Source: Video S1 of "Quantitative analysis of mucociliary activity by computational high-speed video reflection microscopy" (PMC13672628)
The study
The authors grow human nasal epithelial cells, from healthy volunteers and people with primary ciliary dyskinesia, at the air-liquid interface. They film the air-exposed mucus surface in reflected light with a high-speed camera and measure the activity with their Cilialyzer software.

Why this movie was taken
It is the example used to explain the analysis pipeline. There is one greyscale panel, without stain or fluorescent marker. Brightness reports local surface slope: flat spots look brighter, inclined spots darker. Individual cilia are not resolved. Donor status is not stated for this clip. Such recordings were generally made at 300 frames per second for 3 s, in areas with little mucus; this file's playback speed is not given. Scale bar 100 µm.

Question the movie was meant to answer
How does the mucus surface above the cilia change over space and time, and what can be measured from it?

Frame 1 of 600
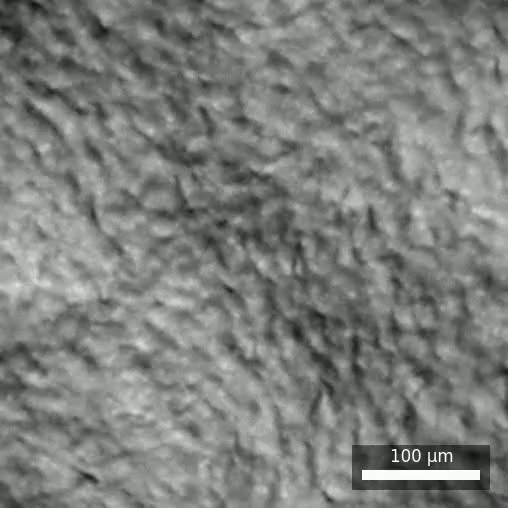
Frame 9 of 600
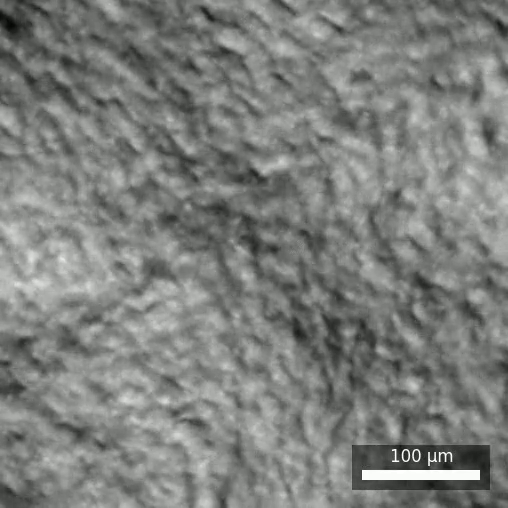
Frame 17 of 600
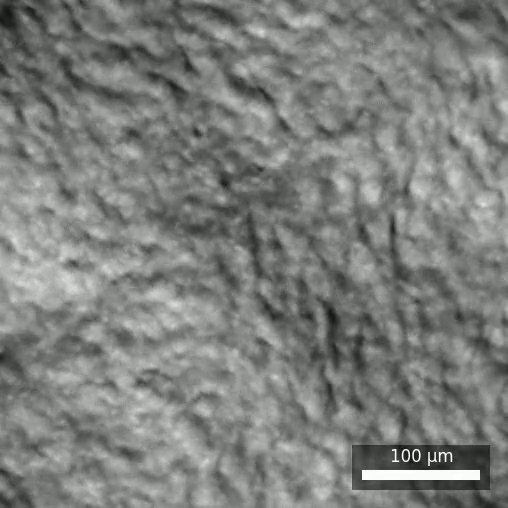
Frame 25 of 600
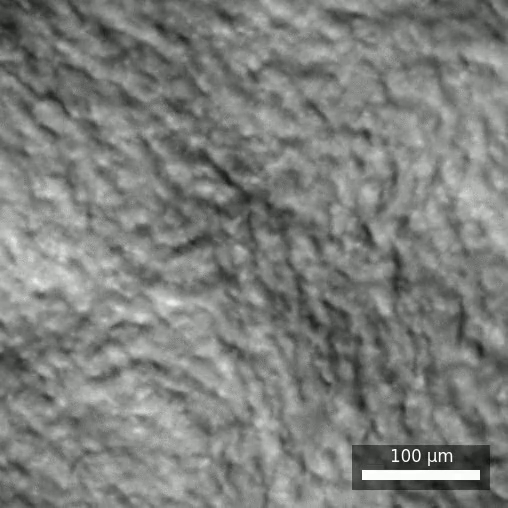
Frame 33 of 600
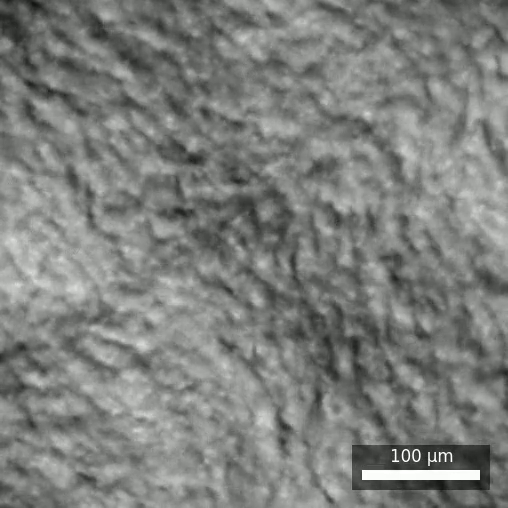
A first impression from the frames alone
Simple phase slip predicts about four disruptions, but only one irregular episode is clear. With periods near 37 and 29.5 frames, the two groups should slip by one full cycle about every 145 frames, roughly four times in the clip. The kymograph shows one clear irregular spell, about frames 260–380. Streaks before and after it lie close to one continued beat count, about six periods apart, so the outer cells may have kept time while their visible wavefront was lost. This weakens my earlier phase-slip explanation and favours a rarer event, such as a third front crossing the line or a temporary change in wave direction. A few streaks in the spell seem to slope the opposite way, but I am not sure of this.

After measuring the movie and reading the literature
One pair of cilia patches drifts apart steadily
At one site, two patches of rippling mucus surface about 60 µm apart beat at slightly different rates, so one gains about four beats on the other during the clip, as simple drift predicts; no slip is missing, although the disruption looks uneven to the eye.

Limits first. This is one pair of patches in one recording. The main result holds in 5 of 17 neighbouring columns, a strip about 7 µm wide that includes the reader's line. A test for phase locking was inconclusive, and no second recording shows the same clean drift.

Cilia on a cultured airway surface beat in small neighbourhoods, and the mucus above ripples with them. The first reader compared two neighbourhoods, expected one to overtake the other about four times, saw one disturbed spell, and doubted simple overtaking.

The rates were right: 37.0 and 29.5 frames. Followed through the clip, the faster patch gains 3.9 cycles in 560 frames, one per 146 frames, with a residual of 0.07 cycle. The slower patch never misses a beat; its intervals stay at 34-40 frames on that line. So the reader's idea that the outer cells kept time is supported, but the inference that slips are missing is not.

Why does it look like one event? At least two drops in regularity, near frames 231 and 311, occur in all six columns tested; a third, near 411-431, in four. Between the patches lies a zone with a mean period of 31.6 frames, and dislocations at x=474 fall in two bands of rows. A synthetic surface with three rates gives four unevenly timed net slips; with equal rates, none. This makes uneven disruption unsurprising, but does not prove that it caused each visible drop.

The doubtful remark about opposite slopes is correct for rows 20-32 in frames 236-343, but also applies to 21-73 and 461-527. Neighbouring columns reverse at other times, and the area-averaged vertical component does not reverse in 240-380. The drift model did not reproduce these reversals, so their cause is open.

Splicing, image drift and filtering are unlikely causes; the authors' filtered copy gives the same counts but is the same recording. Among 150 random pairs, rate differences this large occur in 12 here and 13 in an independent recording, yet the drift is near-linear in only 3 and 0.

The source text describes patchy frequencies and fading wavelets; I found no account of slips in the passages read, and figure images were unavailable. Slips between groups of different rate are established in Volvox. What remains new is one human-airway example. That the patches are separate cell groups, and why they stay out of step, is untested.

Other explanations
(a) A rare event in 260-380 (third front or change of wave direction): about 15% as the cause of the visible spell. For: rows 20-32 reverse in 236-343; the deepest dips fall just before and inside the window; my drift model does not produce reversals. Against: no slip is missing, reversals recur at 21-73 and 461-527, area-averaged vertical wave component over rows 24-60 is never reversed in 240-380, and neighbouring columns reverse at other times. (b) Real pause of the outer cells: under 2%. (c) Artefact of filter, drift or splicing: about 3%; three bands and the authors' filtered copy agree at x=474. (d) One border with four evenly spaced defects: not seen at x=474, where defects lie in two bands and are uneven. (e) Chance choice of a clean line: about 10%; the pair is one of few linear ones, and only 7 µm wide. (f) Mucus thickness or rheology changing the signal: cannot be excluded, cilia are not resolved.

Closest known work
PMC4528573 (opened in passages) is nearest: Volvox metachronal waves broken by recurrent phase defects, described as slips of one full cycle between two groups, with frequency plateaus, recognised in kymographs and attributed to local frequency bias. Same signature. Left as new: one instance on a human nasal mucus surface, with two or more borders. PMC9940908 (opened in passages): zebrafish nose and brain, frequency patches restrict synchrony; no slip count in what I read. PMC6097603 (opened in passages): model rotor chains with slips and non-locked subgroups. PMC8827335 (opened in passages): reflection microscopy of excised airways, disordered wave field. PMC3973360 (not opened, title and opening only): slips in paired Chlamydomonas flagella.

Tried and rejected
Wrongly scaled band-pass (bottom panel and cycle counts) discarded. Whole-field 2D singularity count, about 885 per frame, too dense to isolate events; no excess in the upper region in 260-380, the highest counts there being earlier, near frames 60-140. 'Three similar dips' narrowed: two in 6 of 6 columns, third in 4 of 6 and of variable depth. 'No phase locking' withdrawn as inconclusive. Slope reversal tied to middle-outer phase: reversed 75-93% near half a cycle, 0-32% near zero and 48% in one bin, about three sweeps only, not counted. Random lines here carry a median of 26 dislocations against 17 on this line, net 2 against 3, so the site is not unusually disturbed.

